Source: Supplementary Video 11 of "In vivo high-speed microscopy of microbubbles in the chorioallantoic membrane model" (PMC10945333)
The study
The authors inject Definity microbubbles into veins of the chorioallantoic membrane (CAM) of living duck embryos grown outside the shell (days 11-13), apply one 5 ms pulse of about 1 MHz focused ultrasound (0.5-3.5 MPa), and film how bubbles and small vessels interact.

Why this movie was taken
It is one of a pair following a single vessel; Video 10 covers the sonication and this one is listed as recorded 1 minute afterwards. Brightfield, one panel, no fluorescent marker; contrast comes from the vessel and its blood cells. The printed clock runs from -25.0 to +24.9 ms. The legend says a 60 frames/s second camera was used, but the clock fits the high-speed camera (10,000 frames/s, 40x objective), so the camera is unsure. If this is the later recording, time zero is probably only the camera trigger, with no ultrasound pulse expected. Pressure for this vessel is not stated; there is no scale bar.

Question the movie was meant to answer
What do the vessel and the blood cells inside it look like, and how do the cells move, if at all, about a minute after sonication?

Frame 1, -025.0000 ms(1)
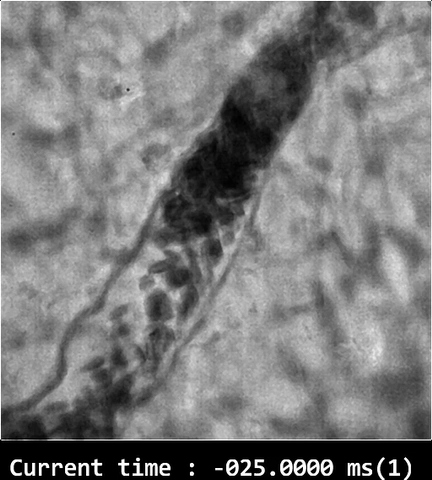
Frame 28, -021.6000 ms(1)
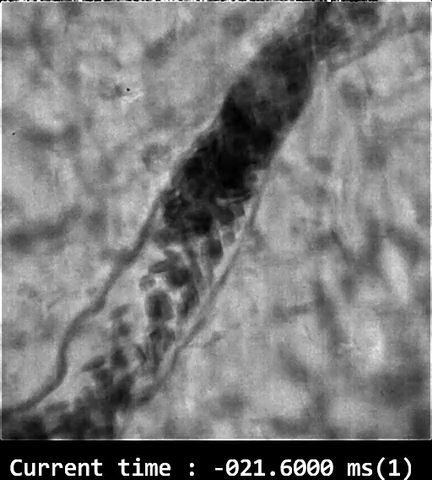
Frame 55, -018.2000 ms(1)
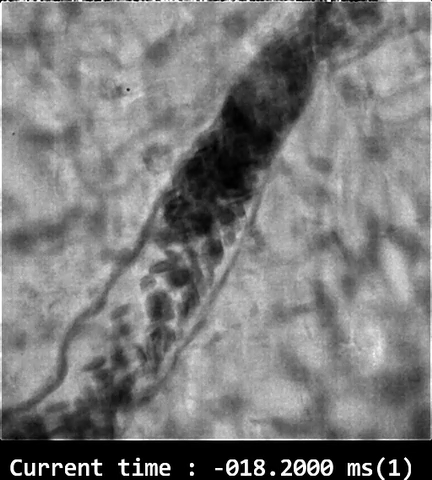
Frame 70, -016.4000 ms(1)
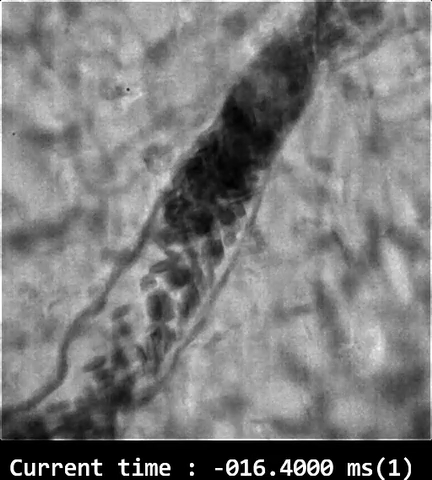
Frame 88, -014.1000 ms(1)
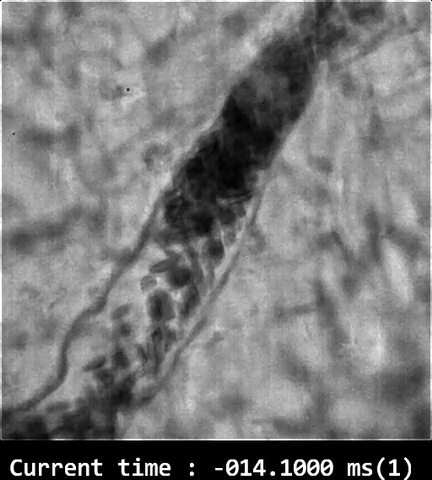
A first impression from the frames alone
Cells close up on an unyielding column, so displaced plasma or extra lumen volume must be hidden somewhere. The notes measured the loose erythrocytes creeping about 1 µm at the far end, about half as far mid-stretch and hardly at all at the column, relative to walls that hold their outline. Blood is nearly incompressible. If the plasma moves with the cells, it must leave through the column, the wall or an unseen branch; if only the cells converge, plasma must slip back past them, for example along the clear strip. A further option is that the wall yields too little to see: a 1 µm advance into a stretch several cell lengths long would need only about 1% more diameter, near or below what could be measured. That would make the creep pulse-wave filling that may reverse later in the beat, with no net flow. The clip covers only a fraction of a likely heartbeat, so it cannot separate lasting seepage from a to-and-fro movement.

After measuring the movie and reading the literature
Blood cells close up against a yielding clot
In one small vessel filmed a minute after an ultrasound pulse, red cells creep for 50 ms toward a dense blood column whose near end creeps back slightly, while the walls that could be measured widen too little to hold the volume if plasma moves with the cells; where the plasma goes was not seen.

The missing test comes first: this movie has no plasma marker, covers one vessel for 50 ms, and cannot say where fluid goes or whether motion reverses later in the heartbeat.

In Video 11 a dense dark column fills the upper vessel, with loose erythrocytes upstream. I tested whether the cells close up, whether the column stays still, and whether the wall could take up the volume.

The cells do close up. With tissue sway removed, 23 of 25 far-end windows advanced (median 1.9 px), 24 of 25 mid-stretch (1.0 px) and 12 of 12 in the left lane beside the column (1.2 px); wall windows scatter by 0.13 px. Far-end tracks cover 2.3 px, about 1 um by the Fig. S8 bar. The windows overlap and are not independent cells. The right lane hardly moves (3 of 9), so the creep is not a smooth fade toward a rigid stop.

The column is not unyielding. Its near end moved back in 14 of 16 edge windows and 18 of 20 column windows, by about 0.4-0.6 px, while its deep part was still. Adjoining walls shear by up to 0.2 px, so part of this retreat may be tissue.

The first reader thought wall widening too small to measure. It is measurable. If plasma travels with cells, the vessel needs about 0.7 px of round widening in 50 ms. Raw frames give 0.06 px (95% range -0.03 to 0.15), and injected 0.25 and 0.5 px ramps show up. The measured walls therefore do not hold it in the image plane; depth, unmeasured wall and out-of-frame segments remain. Optical density supports packing at the column edge but not at the far end.

What is left is plasma leaving unseen, or cells moving through plasma. I favour packing with local loss, at 0.45. Uniform filtration would need about 3 um/s, several-fold above the frog capillaries compared.

Two of four other movies converge: Video 12, a clot with a leak marked in Fig. S8B, and Video 4, with a visible hole. Both are within 35 ms of a pulse and faster. Videos 2 and 10 do not clearly show it. No second one-minute clip was opened, so the slow creep stands as n = 1.

The nearest opened paper is the source, which reports the clot and slowed flow in Fig. S8A and two-sided flow to leaks in Fig. 5. Reading creep toward a block as fluid loss is the Landis argument. New are the tracked creep, the retreating end and the diameter bound: a modest new case of a known kind.

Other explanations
1) Cells move relative to plasma, which stays or slips back, no net flow. For: lanes differ, a clear strip exists, only cells were tracked. Against: nothing measured. About 0.27.
2) Wall widening stores the volume (pulse filling that may reverse). For: 50 ms is only part of a likely heartbeat. Against: upper 95% bound 0.154 px against about 0.7 px needed in 50 ms, with 0.25 and 0.5 px injections seen. Open: widening in depth, outside measured walls, or out of frame. About 0.15.
3) Uniform filtration through the wall. Landis relation gives about 3 um/s (inferred); frog capillary conductivities of 2-18 x10^-7 cm/s/cmH2O at 30 cmH2O give 0.06-0.54 um/s. Needs severe wall damage. About 0.05.
4) Sway, focus or depth artefact. Against for the advance: medians 1-1.9 px against wall SD 0.134, sway regressed out. About 0.05 for the advance, about 0.2 for the retreat.
5) Cells turning or moving in depth: untested, about 0.05 as main cause.

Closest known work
PMC10945333 (source, opened): nearest. Same: two-sided red cell flow to a leak, and clots with slowed flow. Different: faster, within ms of the pulse, at visible leaks. Left as new: the tracked creep in Video 11, the retreating column end, and the diameter bound.
PMC4425974 (opened by passages): modified Landis method, reading marker-cell creep toward a blocked end as filtration. Same logic; deliberate block, dilute cells, frog capillary.
PMC9800738 (opened by passages): ultrasound and bubbles in tumour vessels; slow or trapped clots, stagnant cells, leakage, flow reversal; no cell-scale convergence.
PMC3197572: search hit, not opened; laser microhemorrhage.

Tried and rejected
- Sway as the whole cause: rejected.
- Stop-and-go advance: fits constant rate plus sway.
- Hidden in-plane widening: rejected for the measured walls, after repeating without affine correction; the earlier injection was made after registration and was not a full test.
- Optical density as cell count: agrees in one zone, fails in another.
- Exit into a nearby capillary: no cell seen to leave, plasma untested.
- Video 12 wall widening: fits inconsistent, so its balance is untested.
- Flicker frames, 44 of 400, dropped.
- A check returned no output; its tests were rerun in a check.

